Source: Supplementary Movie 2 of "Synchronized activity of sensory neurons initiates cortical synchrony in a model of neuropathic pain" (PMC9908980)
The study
The authors image calcium in sensory neurons of the dorsal root ganglion (DRG) and in the somatosensory cortex of awake mice, and test how activity in the ganglion relates to cortical activity and pain-like behaviour, using nerve injury and locally applied drugs.

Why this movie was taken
It is the resting awake recording in a set of three; the other two show DRG neurons after BzATP (applied to the ganglion) or ATP (applied to the sciatic nerve). The label "Pre" presumably means before drug, in an uninjured (naive) mouse. Cell bodies in the left lumbar 4 DRG of a Thy1-GCaMP6s mouse are seen by two-photon microscopy through an implanted window, with the spine fixed. GCaMP6s (greyscale, brighter when calcium rises) is expressed in a subset of sensory neurons. Single panel, 200 frames; the printed clock runs from 00:00 to 02:31, read as min:s (about 0.76 s per frame). Scale bar 50 µm.

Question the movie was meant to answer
What calcium activity, if any, do DRG neurons show at rest in an awake mouse, and how does it compare between cells?

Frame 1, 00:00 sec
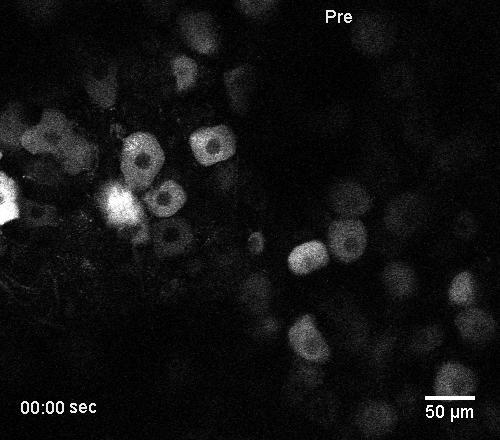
These are the cell bodies of primary sensory neurons in the lumbar 4 ganglion, which serves part of the hindlimb. Each is pseudounipolar: one stem axon splits into a branch to skin, muscle or other tissue and a branch to the spinal cord. Impulses can pass the split without the soma having to relay them, but spikes that invade the soma open voltage-gated calcium channels, and GCaMP6s reports the rise as a transient lasting about a second or more. Somata have essentially no synapses; unlabelled satellite glia wrap them and can influence them, partly through ATP. In uninjured ganglia, spontaneous firing is generally sparse, so this recording tests how quiet the neurons are in an awake animal before purinergic drugs.

At the start, most labelled somata glow moderately or dimly, and several show a dark nucleus inside bright cytoplasm, as expected of an indicator largely kept out of the nucleus in healthy cells. Profiles range from under 20 to about 50 µm, though some are only partly in the optical section. Two neurons are far brighter. They may be holding high calcium, or simply express more GCaMP6s; one frame cannot separate these, and only changes over time will reveal activity.

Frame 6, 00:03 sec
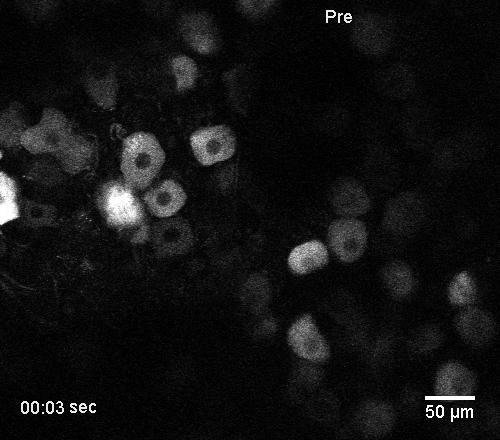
Three neurons are finishing calcium transients as the recording opens. The small mid-ganglion soma, about 15 by 23 µm, fades to near background within three seconds, and so do a dim soma in the upper group and another on the far side of the ganglion. Each loses signal steeply at first and then more slowly, as expected when calcium is pumped out after spikes and GCaMP6s releases it. Their neighbours keep both brightness and position, so tissue slipping out of the optical section is a poor explanation. By 00:03 the upper soma is brightening again, together with a thin straight process below the squarish neuron, which may be its axon.

The large ringed cells with dark nuclei hold steady cytoplasmic signal and show no burst. The two brightest neurons also stay bright; a single brief transient would probably have begun to fade by now, so they have a high resting signal, from strong expression, raised basal calcium or continuous firing. A fine coiled process beside the large ringed neuron is probably a stem axon; in DRG, some wind into a glomerulus near the soma before they split.

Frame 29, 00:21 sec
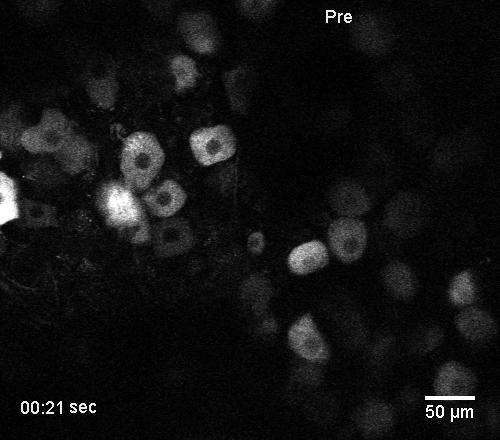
Three sensory neurons fire repeatedly while most of their neighbours stay silent. The upper soma peaks at 00:04, the far soma at 00:04 to 00:05 and the small mid-ganglion soma at 00:06. The small soma fires again, more weakly, near 00:11, the upper one near 00:14 and the far one at 00:17; then the small and upper somata light up together at 00:20 to 00:21. Every event has the shape of a calcium transient: GCaMP6s climbs within one or two frames as spikes open calcium channels, then falls over several seconds. The order differs each time, as expected of neurons driven by separate inputs rather than of tissue moving as a whole.

The thin process below the squarish neuron brightens with the upper soma at 00:04, 00:14 and 00:20, so it is probably that neuron's axon, filling with calcium as spikes pass.

The large ringed neuron keeps steady cytoplasm and a dark nucleus, and the two brightest neurons hold their level. Drifts of about 10% in the medium and squarish neurons could be a few spikes or a slight change in the section sampled. The small soma's size suggests a C- or Aδ-type cell.

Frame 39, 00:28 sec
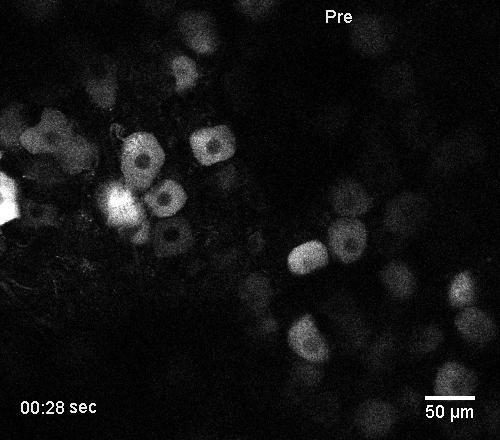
The same three neurons keep firing, each on its own schedule. The small mid-ganglion soma, lit at 00:21, decays smoothly to near background by 00:25 and fires again, more weakly, at 00:27. Its fall has a time constant of about 1.5 seconds, in the range expected for GCaMP6s in the intact animal, so loss of signal within a few seconds is what calcium clearance should look like. The far soma peaks at 00:22 to 00:23 and the upper soma at 00:24 to 00:25, when the thin process below the squarish neuron brightens with it, again as an axon of that cell would.

The large ringed neuron shows no such event and the two brightest neurons keep their level to 00:28. Resting activity is thus confined to a few dim cells that almost vanish between bursts: at low calcium GCaMP6s is dim, so a silent neuron is easily missed and a firing one seems to appear from nowhere.

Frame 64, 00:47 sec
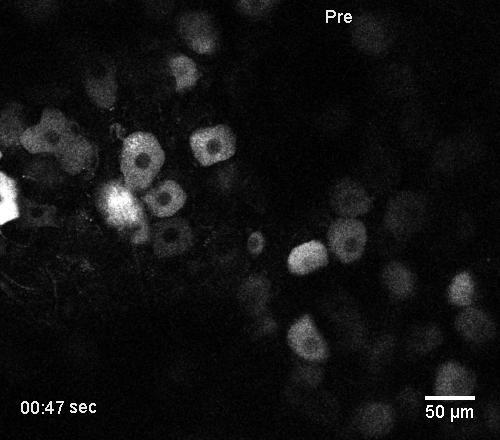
Activity in the three dim neurons reaches its highest density so far. The upper neuron fires almost continuously from 00:30 to 00:41, with its strongest signal at 00:35; new spikes arrive before earlier calcium is cleared, so its transients pile up. The thin process brightens with it, most clearly at 00:31 to 00:32 and 00:34 to 00:35, which strongly supports its being that neuron's axon. The small mid-ganglion neuron fires at 00:31, 00:38 and 00:47, each time as a bright ring around a dark nucleus, because the indicator sits mostly in cytoplasm. The far soma fires at 00:32 to 00:33, 00:38 and 00:46.

At 00:38 all three are lit, yet at 00:34 to 00:35 the upper soma peaks while the small one is dark, and at 00:47 the small one peaks while the upper one is dark. Overlaps of this kind can arise by chance among frequently active cells.

The large ringed neuron remains silent beside them. The bright neuron next to it has dimmed by several percent since the start, slowly and without transients, so bleaching, drift or a gradual fall in calcium are all possible; the neuron at the edge of the field holds its level near display saturation.

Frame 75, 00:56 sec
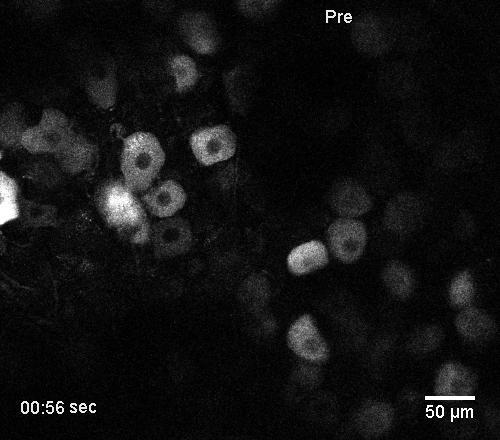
The small mid-ganglion neuron's burst ends with a clear example of calcium clearance. Its soma dims from 00:48, is faint by 00:50 and is near background by 00:52, falling by roughly 40% per frame while its neighbours stay constant; calcium pumps and release from GCaMP6s together set that curve. It then rests through 00:56.

The far soma fires at 00:50 and again at 00:54. The upper neuron, silent since about 00:43, fires at 00:54 and more strongly at 00:56, and the process below the squarish neuron brightens with it. The upper soma and process are best read as one firing neuron, soma and axon.

The large ringed neuron stays flat through all of this, and the medium neighbour shows nothing beyond small fluctuations, so activity passes between the three dim cells without spreading to the neurons around them.

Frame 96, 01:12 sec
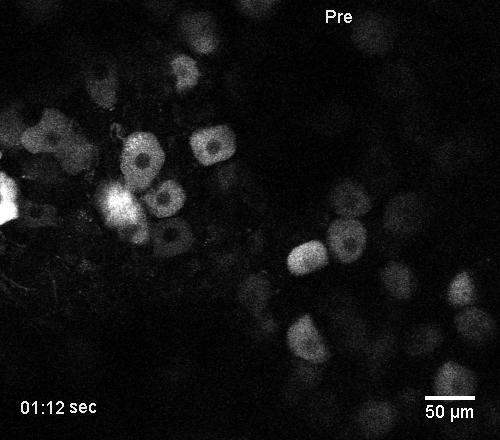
All three active neurons fire again, in changing order. The upper neuron stays lit until 00:59, with its axon visible at 00:58, and decays as the small mid-ganglion neuron rises to a peak at 01:00. The far neuron fires at 01:03, the small and upper ones together at 01:04, the upper one again at 01:06 and the small one alone at 01:09. Each event rises within one or two frames and decays over a few seconds, so they are separate short bursts. Weaker peaks, such as the small neuron's at 01:04 and 01:09, probably follow fewer spikes.

An alternation of soma against soma might suggest the tissue rocking in depth, but the neighbouring neurons keep their outlines and brightness through these onsets, and the pair that alternate at 01:00 fire together at 01:04.

The large ringed neuron holds a steady signal and a dark nucleus. The bright neuron beside it is still far brighter than its neighbours but has dimmed by about a tenth since the start.

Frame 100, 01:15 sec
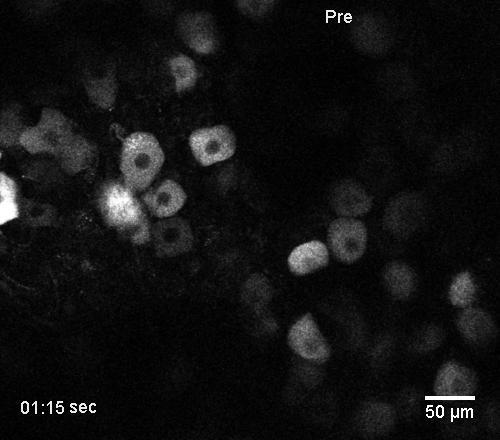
The three active neurons pause together. The small mid-ganglion soma loses the last of its calcium from the 01:09 burst by 01:13, and neither it, the upper soma nor the far soma fires before 01:15. A gap of a few seconds is expected when each cell fires only several times a minute. The large ringed neuron's cytoplasm stays flat. The squarish neuron brightens by about 10% across its cytoplasm by 01:15, which could be a few spikes or a slight change in the section sampled.

The coiled process can be followed to the upper edge of the large ringed neuron. This continuity strengthens the idea that it is that neuron's own stem axon, wound near its origin, although a single optical section cannot exclude another process passing close by. Neither the coil nor the soma shows a transient, so no impulse traffic is detectable along it here.

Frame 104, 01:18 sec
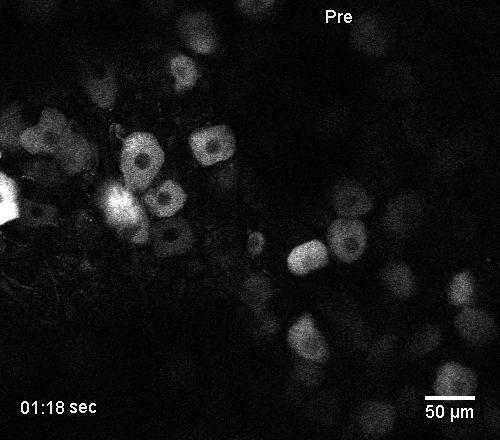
The small mid-ganglion neuron breaks the pause with a burst. Its soma is at baseline through 01:17, then at 01:18 rises about threefold within one frame to a clear ring of cytoplasmic GCaMP6s around a dark nucleus. Calcium entry through voltage-gated channels can lift the indicator this quickly, especially in a small soma with a high surface-to-volume ratio. The bright oblong neuron beside it keeps the same brightness and outline across that frame, as do the other neighbours, so the onset comes from the cell and not from a shift of the tissue. The far soma is just beginning to rise as well.

The squarish neuron loses its small gain of the previous seconds and settles below its earlier level by 01:17. That could be calcium clearing after a few spikes, but the lower resting level suggests some change in the section sampled. The large ringed neuron is unchanged.

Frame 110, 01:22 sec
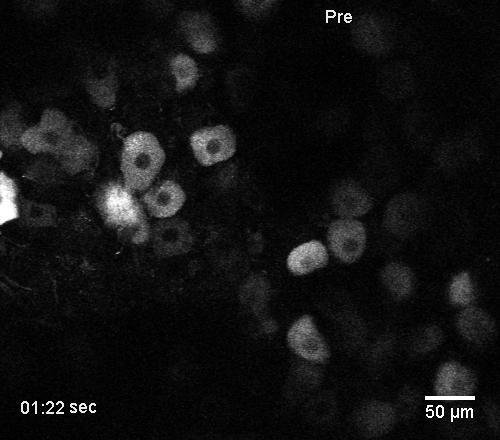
All three active neurons fire within four seconds, and two of them fire twice. The small mid-ganglion neuron peaks at 01:19, begins to decay, then rises again at 01:20 before the first transient has cleared, and fades to a trace by 01:22. A dip and recovery of this kind is what a second burst produces on a slow indicator. The far soma peaks at 01:19 and decays smoothly. The upper soma fires at 01:19 and more strongly at 01:21, with its axon below the squarish neuron brightening at 01:21.

The bursts are close but not locked: the upper neuron's second peak comes about a second after the small neuron's. A shared drive, such as limb or body movement activating several endings, could cluster them, but three frequently active cells will also cluster by chance.

The large ringed neuron shows no transient.

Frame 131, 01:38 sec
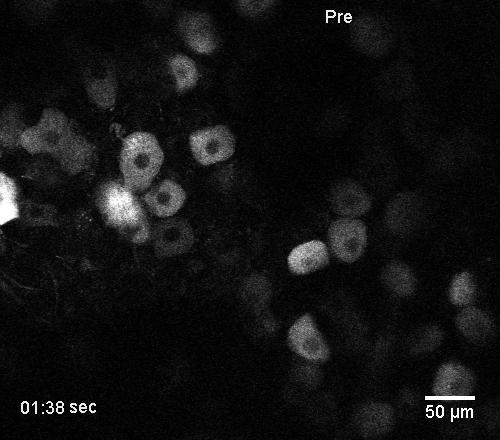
Activity thins but does not stop. After its double burst the small mid-ganglion neuron returns to baseline by 01:25, then fires once weakly at 01:28 to 01:30, less than half the size of its earlier transients and so probably few spikes. It then rests through 01:38. The far neuron gives one full-sized transient, rising at 01:31, peaking at 01:32 and decaying over the next four seconds. The upper neuron, so busy in the first minute, clears its last burst by 01:24 and then stays silent, and its axon stays dim with it.

Each neuron therefore changes its rate over time on its own: the upper one has fallen quiet while the far one continues. A shared loss of focus would have dimmed the resting neurons near them as well, and it does not.

The large ringed neuron remains flat.

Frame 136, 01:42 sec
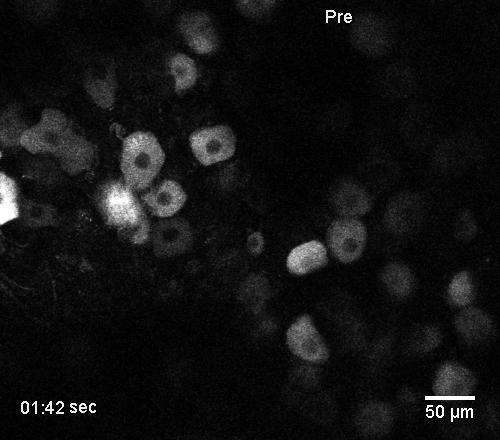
The small mid-ganglion neuron and the far neuron fire in the same second after several seconds of silence. The small soma shows a trace at 01:41 and by 01:42 is a clear ring of cytoplasmic GCaMP6s around a dark nucleus; the far soma rises from baseline at 01:42. Calcium entry during a short burst explains both rises, and the neighbouring neurons keep their brightness across those frames. A faint ring-shaped profile, a little below the dim ringed neuron next to the brightest pair, brightens at the same time and may be a fourth active cell or process.

Near-simultaneous onset could reflect a common stimulus to the limb or a moment of movement by the awake animal, but in earlier bursts these cells fired at different times, so coincidence is enough. The upper neuron stays silent, so any shared drive does not reach it.

The large ringed neuron shows no matching rise.

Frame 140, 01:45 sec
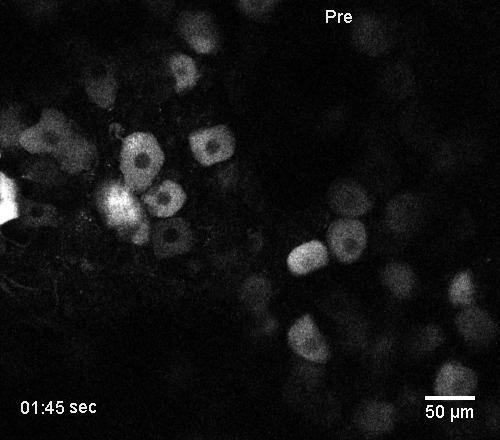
The small mid-ganglion and far neurons peak at 01:43 and then clear their calcium side by side. Both fall along the same kind of curve, steep and then slower, with a time constant of about 1.5 seconds, and by 01:45 the small soma is faint and the far one nearly gone. Matching decay is expected even if the two cells fire independently, because it is set largely by how fast each soma extrudes calcium and GCaMP6s lets it go, not by a shared cause.

The faint ring-shaped profile below the dim ringed neuron also fades over these seconds. The large ringed neuron keeps steady cytoplasm and a dark nucleus. The medium neighbour sits about 10% above its usual level from around 01:43, evenly across the soma; that may be a few spikes, but it is too small to separate from a slight change in section.

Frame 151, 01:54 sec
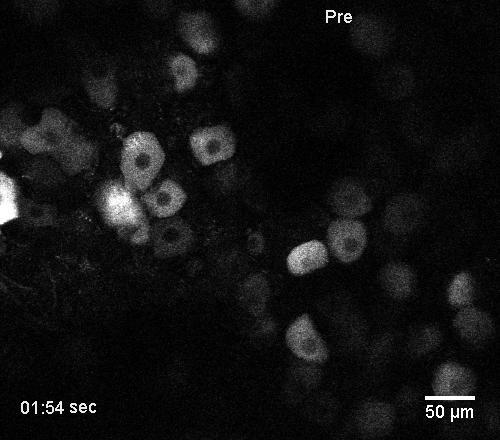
The active neurons fire one after another. The far neuron gives a full transient that rises within one frame at 01:49 and decays by 01:52. The upper neuron, silent since 01:24, fires weakly from 01:51 to 01:53, and its axon below the squarish neuron brightens in the same frames, so the process follows its soma again after a long gap. The small mid-ganglion neuron, at baseline since 01:47, begins to rise at 01:54 as a weak ring of cytoplasmic GCaMP6s around a darker centre.

The three are evidently not a fixed group: the small and far neurons fired together at 01:42 but are several seconds apart here. Each is probably driven by its own endings or by its own membrane instability.

The large ringed neuron shows no rise and decay. The medium neuron stays about 5 to 10% up for part of this period, which is possible weak activity at most.

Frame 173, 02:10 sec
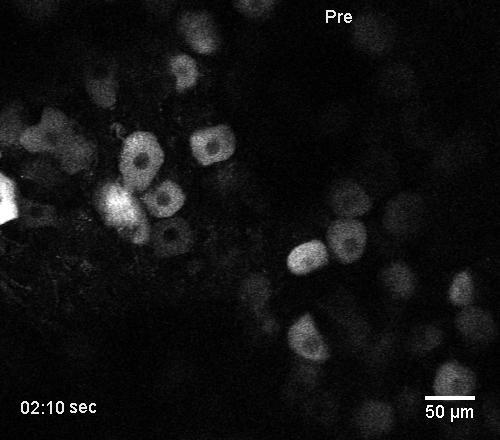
The small mid-ganglion neuron produces its largest burst of the recording so far. Its soma climbs over three frames to about six times its resting signal at 01:55, starts to decay, rises again at 01:57, and clears by 02:02. The stepwise climb and the second peak point to several groups of spikes arriving faster than calcium can be removed. It fires once more, weakly, at 02:05. The upper neuron and its axon brighten at 01:57, and the far neuron fires at 02:04. All three are at baseline by 02:10.

The bright oblong neuron shows no change of outline that follows these bursts, so they are not the small soma moving in and out of the section.

The coiled process still reaches the upper edge of the large ringed neuron without either brightening in a burst, which fits a silent cell and its stem axon. The medium neuron rises by 10 to 15% around 02:01 to 02:05, evenly across its cytoplasm, the most suggestive of its small changes but still unproven as firing.

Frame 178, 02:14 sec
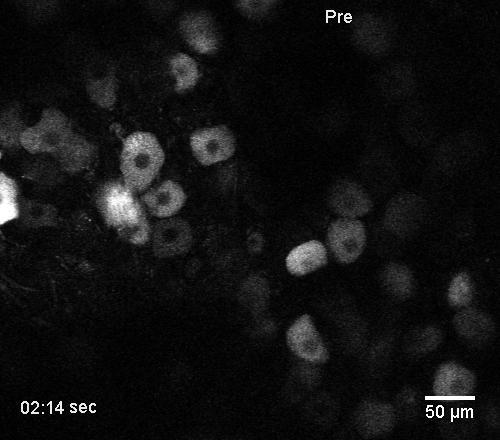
The far neuron and then the small mid-ganglion neuron fire. The far soma rises at 02:11, peaks at 02:12 and decays through 02:13, losing about 40% of its signal per frame as in its earlier transients. The small soma, at baseline until then, rises at 02:13 to about a third of its largest burst and is still lit at 02:14. The order and spacing differ again from earlier bursts, which fits independent firing in two cells.

The upper neuron has not yet responded, and its axon below the squarish neuron is barely visible. The large ringed neuron keeps a dark nucleus and stable cytoplasm.

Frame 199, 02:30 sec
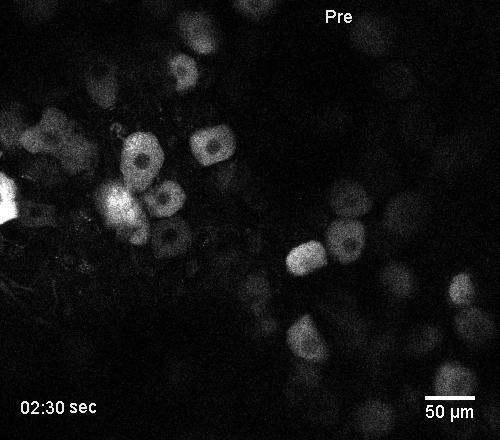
The three active neurons keep firing to the end, while most of the ganglion stays silent. The upper neuron fires weakly at 02:15 with its axon, the far neuron at 02:21, and the small mid-ganglion neuron at 02:24 and 02:26, returning almost to baseline by 02:30. Over the recording the small neuron fires about 20 times and the other two about 16 times each, or six to eight bursts a minute, and their overlaps are no commoner than chance. They are three of roughly 40 visible profiles; in other awake mice at rest, about 14% of DRG neurons show such transients (PMC6625980, PMC11058805).

The large ringed neuron never fires detectably. The bright neuron beside it has dimmed by about 14% and the squarish one by about 20%, slowly, while the lobe below the bright one has brightened, so slow drift in depth is likely. The edge neuron holds its level, partly saturated. GCaMP entering the nucleus marks unhealthy cells elsewhere, but Thy1-GCaMP6 brain neurons show none (PMC4177405), so the missing nucleus in the bright cell more likely reflects the section or its glare.

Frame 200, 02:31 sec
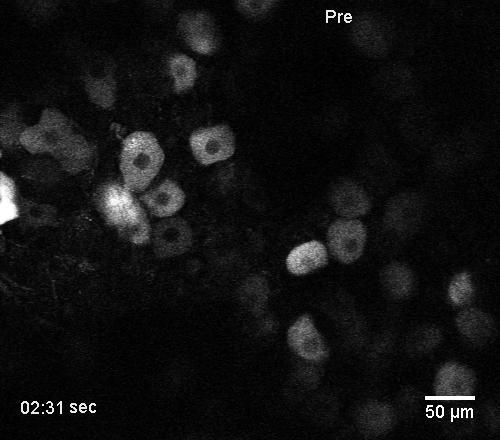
No neuron starts a transient in the last second, and the small mid-ganglion soma finishes clearing the calcium of its 02:26 burst. The ganglion thus closes in one of the short gaps seen between bursts, with all three active cells at rest.

The coil beside the large ringed neuron opens into a strand reaching that soma's upper edge. The soma does not brighten, so this fits a stem axon crossing the optical section rather than calcium moving along it.

I should soften my point about nuclei in the two brightest cells: the edge neuron has a darker patch where the field cuts it off, possibly its nucleus. The lower lobe of the other has a dim centre and may be a separate, smaller neuron overlapping it. High resting brightness in these cells could come from expression, sustained calcium or both.

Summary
In the awake mouse, most lumbar 4 sensory neurons stayed silent for two and a half minutes, but three fired repeatedly. The small mid-ganglion soma gave about 20 calcium transients, the far soma and the upper soma about 16 each. In each, GCaMP6s rose within one or two frames as spikes opened calcium channels, then decayed with a time constant of about 1.5 seconds. Larger bursts, such as the small neuron's at 01:55, reached about six times the resting signal. The thin process below the squarish neuron brightened with the upper soma (00:20, 00:31, 00:34, 00:56, 01:21), so it is probably that cell's axon.

These changes are not movement. Neighbouring neurons kept their outlines and brightness at the onsets, the tissue shifted by no more than about a micrometre, and the three cells fired in varying order. The large ringed neuron stayed flat. The medium and squarish neurons varied by about 10 to 15%, too little to call firing. The squarish neuron and one of the two brightest dimmed slowly, probably by drift in depth or bleaching.

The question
Answered for this field. DRG neurons show resting calcium transients in an awake mouse, in a small minority: three of roughly 40 visible profiles. Other work on awake mice finds about 14% active at rest, with transients of about six seconds (PMC6625980), and a similar fraction before nerve injury (PMC11058805). The active cells differ in rate and size of burst and fire independently; overlaps were no commoner than chance. The upper neuron was busiest in the first minute and a half, while the other two fired throughout. Cells that look bright are not the active ones: the active cells almost vanish between bursts. Isolated spikes may be missed, saturation could hide changes in the brightest cells, and one ganglion is a small sample.

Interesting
What drives the three neurons is unknown. Skin contact, limb position or intrinsic instability of the membrane could each do so, and the animal's behaviour is not shown. Filming the hindlimb during imaging and blocking the nerve with lidocaine would separate input from activity arising in the ganglion.

The upper soma and its axon brighten within the same frame. Faster imaging could show whether calcium appears first in the axon, as expected if impulses travelling past the split invade the soma.

The silent ringed neuron's coiled process is probably its stem axon, wound into a glomerulus. A depth stack or a single-cell fill would test this.

Independent firing argues against strong coupling among these three cells, though they are not close neighbours. In other work, communication between cells in sensory ganglia increases after nerve injury or inflammation (PMC8909456). Repeating this coincidence test after injury, with and without gap-junction blockers, would show whether it binds neurons into groups.

